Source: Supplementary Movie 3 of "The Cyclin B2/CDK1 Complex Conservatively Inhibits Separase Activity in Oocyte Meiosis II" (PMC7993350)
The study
The authors inject mRNAs into ovulated metaphase II (MII) oocytes from ICR mice, activate them without sperm (parthenogenetic activation, 10 mM strontium chloride in calcium-free CZB medium), and test whether a non-degradable cyclin B2 (Δ50cyclin B2-Venus) affects the second meiotic division.

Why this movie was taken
It is the control. The oocyte was injected with mCherry-H2B mRNA only (200 ng/µl), which labels chromosomes, kept 2 h in KSOM medium, then moved to activation medium for live confocal imaging. Four panels, left to right: a dark channel (probably Venus, not expressed in this control; the panels are not labelled), mCherry-H2B (orange), transmitted light, and merge. Stacks of 30 z-slices, 2 µm apart, were acquired; how they are displayed is not stated. The printed clock runs from 0 to about 4 h 36 min over 74 frames, about 3.8 min apart if evenly spaced. How clock zero relates to strontium addition is not stated. Scale bar 20 µm.

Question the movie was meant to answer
What do the chromosomes of a control MII oocyte do after parthenogenetic activation, and when?

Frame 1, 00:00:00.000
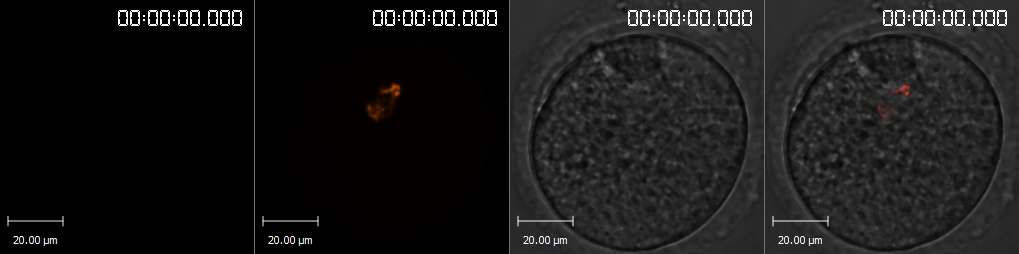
This mouse oocyte was ovulated in metaphase II arrest and has been placed in activation medium, so it may already be leaving that arrest. In such eggs, cytostatic factor (Emi2) restrains the APC/C, so cyclin B–CDK1 stays high and securin keeps separase inactive. Sister chromatids therefore stay joined at their centromeres on a spindle near the cortex. Strontium mimics the sperm's calcium signal: CaMKII promotes Emi2 destruction, which precedes cyclin B loss (reviewed in PMC1794241); the APC/C also degrades securin, and separase cuts the remaining cohesin. Normally one chromatid set then enters the second polar body, and the other forms a pronucleus. This control, injected only with mCherry-H2B mRNA, sets the baseline for asking whether persistent cyclin B2 disturbs that sequence; the empty first channel fits the absence of a Venus fusion.

The chromosomes are still condensed and lie off-centre in the single, round egg, with no pronucleus visible. H2B marks two irregular groups about 11 µm apart, linked by fainter signal. They could be sister sets already separating in anaphase II, since clock zero need not be strontium addition, or parts of a ring-like metaphase plate seen obliquely; one frame cannot decide. The smooth zone beneath the nearest cortex is flanked by two bright lines. It may be organelle-poor cytoplasm over the spindle, an overlying first polar body, or a polar body already being pinched off, so whether cytokinesis has begun cannot be judged. No labelled polar-body chromatin is evident.

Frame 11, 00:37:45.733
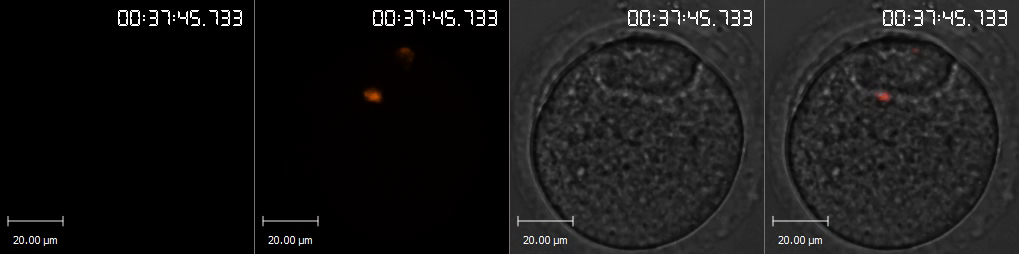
The oocyte has completed sister-chromatid segregation and is forming its second polar body, so the two H2B groups at clock zero were anaphase II sets rather than a metaphase plate. Thin trailing chromatin still lies between them at about 8 min but is largely gone by 11 to 15 min, and their projected separation reaches about 19–20 µm. Separase has presumably cut the centromeric cohesin, while falling CDK1 activity lets the spindle elongate and RhoA–myosin II drive the furrow.

The line joining the sets also turns, from about 40° off the egg's radius to nearly along it by 15 min, before tilting back to about 30°. This fits the anaphase II rotation that sets the spindle perpendicular to the cortex in other mouse oocytes (PMC8448345). The egg's own set shifts about 5 µm toward the cortex as well, so the spindle or egg may also be turning into the image plane, and part of the gain in separation could be projection.

The smooth cortical zone becomes a bounded dome by 15 min, then a broad, flattened body with the outer set inside. It was therefore probably the nascent second polar body, already being furrowed at clock zero. Its chromatin fades, then returns as a cap, probably through focus rather than DNA loss. The egg's set compacts beside the new boundary; neither pronuclear formation nor final abscission can be seen.

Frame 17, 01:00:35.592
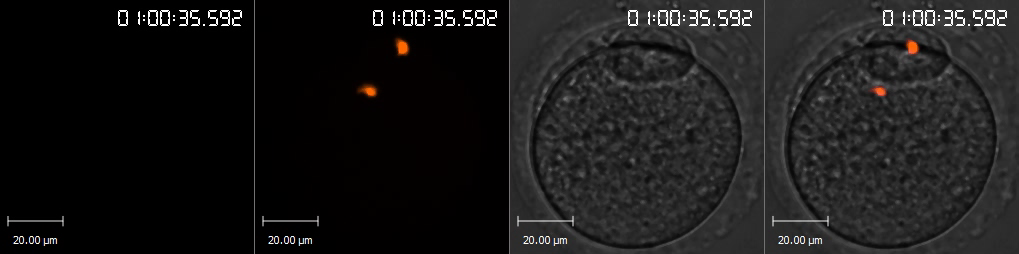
The oocyte has moved from anaphase into telophase II and is holding there. The projected distance between the two chromatin sets has levelled off at about 19–20 µm, so spindle elongation is essentially over. The outer set changes most: its diffuse cap shows two lobes at 45 min, merges into a bright crescent by 49 min, then becomes a compact mass against the polar body's outer side. This probably reflects sister chromatids clustering in telophase, although both sets brighten, so better focus or continued mCherry-H2B accumulation may contribute.

The polar body's visible profile narrows and its boundary with the egg remains distinct, consistent with a constricting furrow, though tilt could also shrink the profile. The egg's set stays compact just beneath that boundary, with a short sideways tail that does not reach the other set and so is not a bridge between them. CDK1 activity is presumably low, but neither set has visibly decondensed and no pronucleus is evident. Abscission remains unproven.

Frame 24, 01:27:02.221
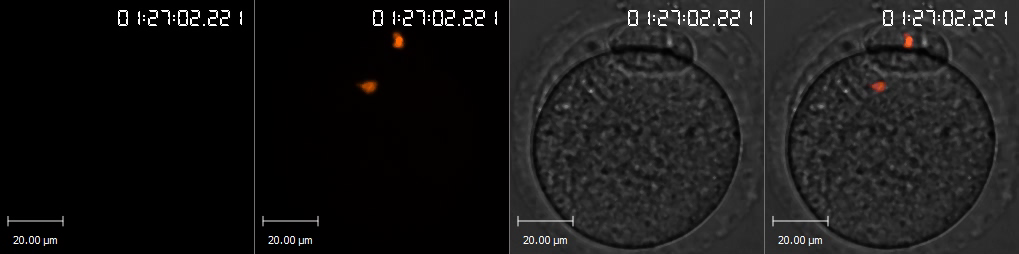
The egg remains in telophase II, with its own chromatin still condensed and no sign yet of a nucleus. Until about 1 h 16 min that set stays a compact mass with its sideways tail. Over the next three frames it dims, and by 1 h 27 min it is clearly weaker, but it does not widen: it keeps its shape, its tail and a width of about 5 µm. Decondensing chromatin should spread as it loosens, so this dimming is better explained by the set leaving best focus. The polar body's set shrinks and dims over the same frames, which also points to focus. CDK1 activity is presumably low, and phosphatases may already be undoing mitotic phosphorylation, but nothing here reports it.

The polar body's chromatin elongates into two lobes from about 1 h 16 min, perhaps by rearranging or turning. The two sets remain about 20 µm apart, so segregation holds. The polar body now bulges farther beyond the egg's outline, which crosses it as a dark arc. It is probably rounding out into the perivitelline space, though a slight roll of the egg would look similar. Abscission still cannot be judged.

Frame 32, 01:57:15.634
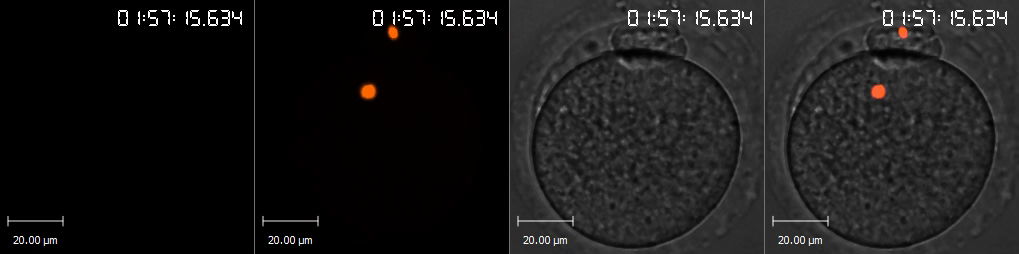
The egg's chromatin is probably becoming a young female pronucleus. It keeps its sideways tail until about 1 h 46 min, then rounds up by 1 h 53 min into a smooth ball, about 5 µm across and brighter at 1 h 57 min. With CDK1 low, a nuclear envelope presumably encloses the set and nuclear import begins to swell it. Its H2B signal rises as it enlarges, so imported, newly translated mCherry-H2B may be adding to it, though focus could contribute. No envelope or nucleoli can be made out in transmitted light. The set regained its brightness while still tailed and unswollen, which confirms that the earlier dimming was focus; rounding and swelling are the first real signs of decondensation.

The polar body's set instead becomes a small, compact oval, perhaps because its scant cytoplasm supplies little import machinery or membrane. The sets now lie about 23 µm apart as the polar body rises farther from the egg and the egg's set moves slightly inward; spindle elongation need not be involved. Abscission remains unresolved.

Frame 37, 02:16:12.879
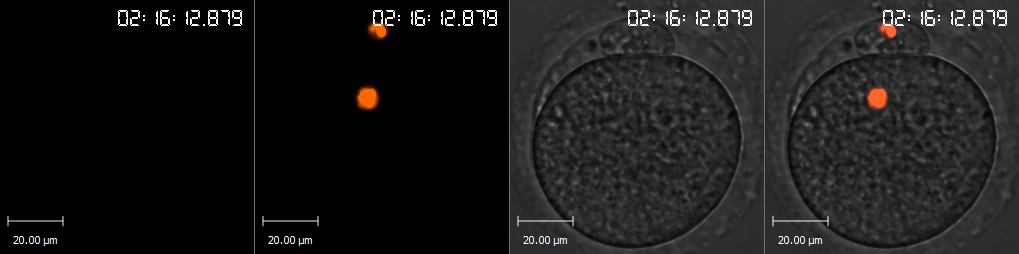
The egg's chromatin keeps swelling steadily, strengthening the case that it is a growing female pronucleus. Its H2B-labelled body widens from about 5 to 7 µm in 19 min, roughly a two- to threefold gain in volume if spherical, with no return of the tail. Import through a newly formed envelope and chromatin decondensation probably drive this. Brighter labelling could exaggerate the apparent size, and neither envelope nor nucleoli can yet be distinguished. This body also moves about 2 µm deeper while the nearby cortex stays put, perhaps carried by the cytoskeleton as the meiotic spindle disassembles.

The polar body's chromatin gains a dimmer second part from about 2 h 5 min and looks two-lobed by 2 h 8 min. It may be loosening, or another portion may have turned into view, so my suggestion that scant cytoplasm keeps it compact is weakened. The dark arc against the egg gives way to a thin boundary, possibly as the polar body shifts or settles; abscission remains unproven.

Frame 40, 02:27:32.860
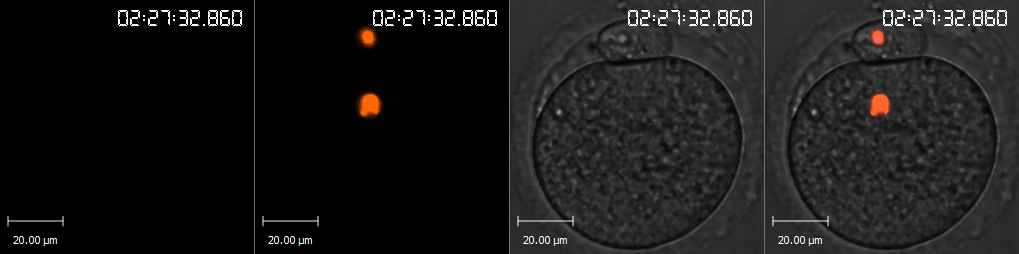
The presumptive female pronucleus is now changing shape more than size, so its rapid swelling appears to have slowed. Its H2B-labelled body stays about 7 µm wide but lengthens slightly to 8 µm. From about 2 h 24 min, a weakly labelled notch opens on its inner side, away from the polar body, and it deepens by 2 h 28 min. Chromatin may be folding around a nucleolus precursor body, or around remnants of the inner spindle pole. Alternatively, decondensing sister chromatids may have settled unevenly. No nucleolus or envelope is resolved, so I cannot choose between these.

The polar body's chromatin is also changing. At 2 h 20 min a compact oval sits beside a dimmer, evenly labelled part; by 2 h 28 min that part no longer stands out, but a dim rim surrounds the oval and the labelled outline stays about 6.5 µm across. The dim part has therefore probably turned in line with the bright one rather than vanished, and modest loosening of some of this chromatin remains possible. A round body in transmitted light coincides with it.

The cortex beneath the polar body flattens and dips, and its dark arc returns. Both chromatin sets shift inward about 2–2.5 µm together, remaining about 24 µm apart; the egg's outline moves under 1 µm the same way. The polar body may be pressing against the egg, or the egg rolling slightly; abscission remains unproven.

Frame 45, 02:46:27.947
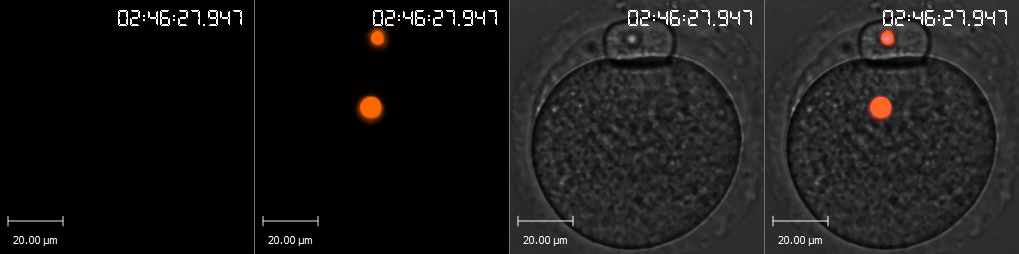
The presumptive female pronucleus has taken up its last projecting chromatin and become a smooth sphere. The notch closes quickly: one of its two prongs is gone by 2 h 31 min, leaving a single nub, and by 2 h 35 min the H2B-labelled body is round. It then stays round while widening only slightly, to about 7.5 µm. Probably, lagging chromatin lobes merged into one nucleus as the envelope sealed and import pressure rounded it, although lobes turning out of view could look similar. A notch this brief argues against my suggestion of a nucleolus precursor body. The uniform signal may be saturated and hide internal nucleoli, and the envelope remains unresolved in transmitted light.

The polar body's chromatin stays a small, compact oval, now shifted about 3 µm sideways. The polar body's outline sharpens into a rounded box resting on a flattened cortex, perhaps as it rotates or comes into focus. The sets remain about 25 µm apart; abscission is still unproven.

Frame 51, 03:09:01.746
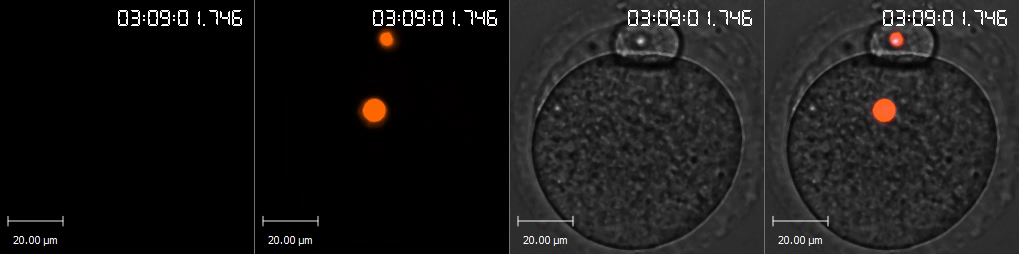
The presumptive female pronucleus is now in slow, smooth growth. Its H2B-labelled body stays round and widens gradually from about 7.6 to 8.2 µm in 23 min, perhaps a quarter more volume if spherical. This suggests that nuclear import and membrane addition continue, much more slowly than in the early swelling, although brighter labelling could exaggerate the width. No notch or lobe returns, which fits a single closed nucleus. The saturated-looking signal would still hide nucleoli, and transmitted light shows no envelope.

The polar body's chromatin does not swell alongside it. It stays a compact, slightly irregular mass about 4–5 µm across with a dim rim, over a bright round body in transmitted light, so the two sets are clearly diverging.

The polar body and its chromatin drift sideways by about 3 µm, while the pronucleus and a granule near the egg's flank each move only about 1 µm the same way. A roll of the whole egg in the image plane would also have carried that granule about 2 µm toward the polar body, which it does not do. The polar body is therefore probably shifting over the egg's surface, with a slight movement of the cytoplasm beneath. The sets remain about 26 µm apart, and abscission is still unproven.

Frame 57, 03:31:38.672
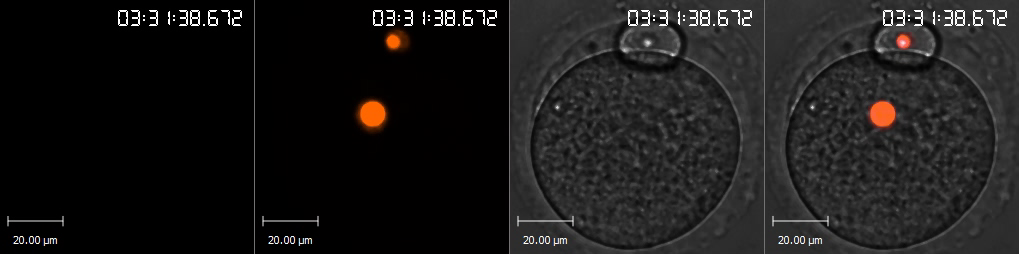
The presumptive female pronucleus keeps growing slowly, with nuclear import and membrane supply presumably continuing. Its round H2B-labelled body widens from about 8.2 to 9 µm in 23 min, roughly a third more volume if spherical. That is at least as fast as before, with no plateau yet.

This body also sits about 1–2 µm deeper, with most of the shift after 3 h 24 min, and does not follow the polar body's chromatin, which drifts about 3 µm sideways. A granule near the egg's flank stays put, so a roll of the whole egg in the image plane is unlikely. The pronucleus may be starting cytoskeleton-driven migration inward, as known in mouse zygotes (PMC7864974), but the step is small.

The polar body's chromatin keeps its compact core, but a faint rounded lobe emerges on one side from about 3 h 13 min and persists, evenly labelled at roughly a quarter of the display range. A similar dim part lay on the core's other side at about 2 h 20 min and then seemed to merge into its rim. A lasting, weakly labelled portion, perhaps partly decondensed chromatin, has probably turned into view again. The egg's cortex regains its convex outline across the polar body's base, perhaps as the polar body settles over it; abscission remains unproven.

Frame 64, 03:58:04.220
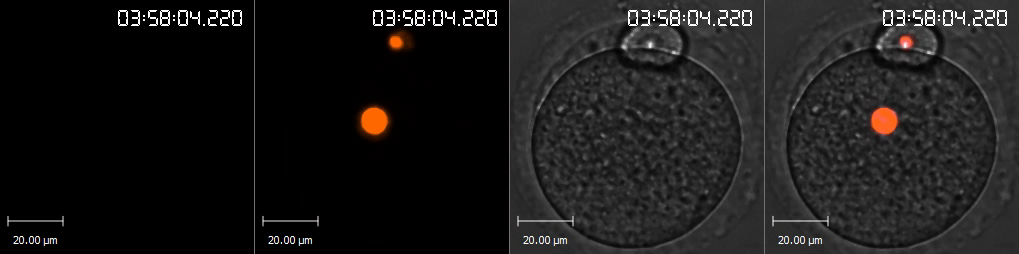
The presumptive female pronucleus is now travelling steadily toward the egg's centre, which strengthens the case for active migration raised in the last note. Its H2B-labelled body moves about 2.5 µm deeper in 26 min, roughly 0.1 µm per min, while the egg's outline and the polar body's chromatin stay nearly put and a granule near the flank moves only about 1 µm. A whole-egg roll therefore explains this poorly, though movement along the optical axis is unseen. In fertilized mouse zygotes, actin drives fast movement near the surface, and microtubules with dynein drive slower movement farther in; female pronuclei there average about 0.06 µm per min at first and 0.04 or less later (PMC7864974). The movement here is thus brisk for a female pronucleus, and its driver is not reported. No sperm was added, so a male pronucleus is unlikely to be guiding it.

Growth continues but is probably slowing: the body widens from about 9 to 9.4 µm, near the limit of measurement.

The polar body's chromatin keeps its compact core, and its faint side lobe stays about as bright without expanding, so any partial decondensation there is not advancing visibly. The mottled part of the polar body lies where it overlaps the egg, so it need not mean deterioration. The sets are now about 30 µm apart because of the pronucleus's movement, long after spindle elongation ended; abscission remains unproven.

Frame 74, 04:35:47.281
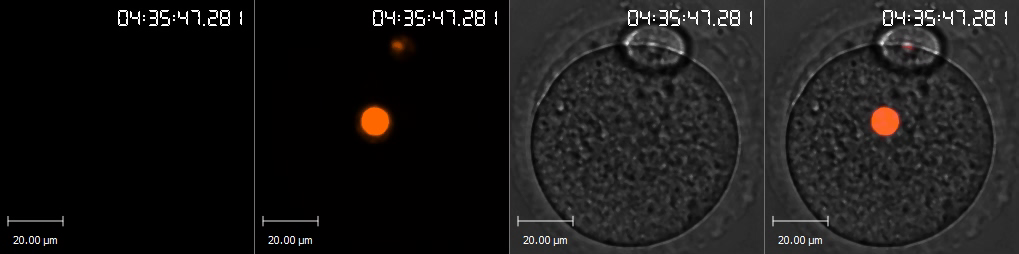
The presumptive female pronucleus has stopped travelling but is probably still growing slowly. Its H2B-labelled body stays round and widens from about 9.4 to 9.9 µm in 38 min, consistent with continued nuclear import. It edges about 0.7 µm farther inward by 4 h 17 min, then steps back as far in one frame, so it ends with almost no net movement. It remains roughly 8 µm from the egg's centre in projection, so centring has paused rather than finished.

The polar body's chromatin weakens from about 4 h 02 min and dims sharply between 4 h 17 and 4 h 24 min, its compact core losing most and its diffuse surround also fading. The bright spot over it in transmitted light fades too, and the egg's outline now crosses the polar body nearer its middle. Movement out of focus is thus likelier than DNA loss, though degradation is possible.

This control egg therefore ends with one pronucleus-like body and a second polar body; envelope closure and abscission remain unproven.

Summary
A mouse egg waits at metaphase II because Emi2 restrains the APC/C. Strontium-driven calcium signals normally remove this block, so separase releases the sister chromatids and falling CDK1 activity permits meiotic exit. These molecular steps are known from other work; the movie shows their outcome in one egg.

At clock zero the mCherry-H2B-labelled chromatin already formed two linked groups about 11 µm apart, best read in hindsight as anaphase II. The trailing chromatin was largely gone by 11 to 15 min as the line joining the sets turned toward the egg's radius. A polar body took shape from about 15 min, and the sets stood about 19–20 µm apart by 38–60 min. The egg's set stayed compact, with a dip in brightness but no widening, until about 1 h 46 min, rounded by 1 h 53 min, and swelled from about 5 to 7 µm by 2 h 16 min. After brief lobing it became a smooth sphere by 2 h 35 min, reaching about 9.9 µm at the end; it moved inward, then stopped about 8 µm from the egg's centre. This is probably a female pronucleus. The polar body's chromatin kept a compact core, gained a dim outer part after about 2 h, and never swelled comparably.

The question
The control egg's chromosomes segregated into two sets, one entering the second polar body and the other forming a single pronucleus-like body. The frames from 0 to 38 min show segregation and polar body formation; 1 h 53 min to 2 h 35 min show rounding and swelling; 3 h 09 min and 4 h 36 min show stable growth without recondensation. This matches other strontium-activated mouse eggs, which form one haploid pronucleus after emitting a second polar body (PMC6101414). The answer is clear for the sequence but partial for timing. Metaphase and anaphase onset precede the recording, and delays after strontium cannot be given. Envelope closure and abscission are unproven. One egg gives no variation between eggs, and the movie alone cannot test cyclin B2.

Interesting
The sister sets diverge. The egg's set grows perhaps seven- to tenfold in volume from 1 h 57 min, if spherical. The polar body's labelled core and rim widen by about a third around 2 h 20 min and then stop, and an evenly dim lobe beside the core may be partly decondensed chromatin. Scarce import factors or membrane in the polar body could explain the difference. I am fairly sure of the difference, but not of the cause; brightening exaggerates size, and turning or focus complicates the polar body. Labelling lamin B and an import reporter would test it.

The egg's chromatin briefly shows a notch and prongs between about 2 h 24 and 2 h 31 min, then rounds. Lagging chromatin may be joining one nucleus. Confidence is low, because turning could mimic it. Faster three-dimensional imaging with kinetochore and envelope markers would help.

The pronucleus moves inward about 2.5 µm between 3 h 32 and 3 h 58 min, then stops by about 4 h 17 min, probably without a male pronucleus. At about 0.1 µm per min this is faster than the average for female pronuclei in fertilized eggs (PMC7864974), and it suggests that the egg's own cytoskeleton can start centring. Confidence is moderate, since depth is unseen. Three-dimensional tracking with dynein, microtubule or actin inhibitors would test it.

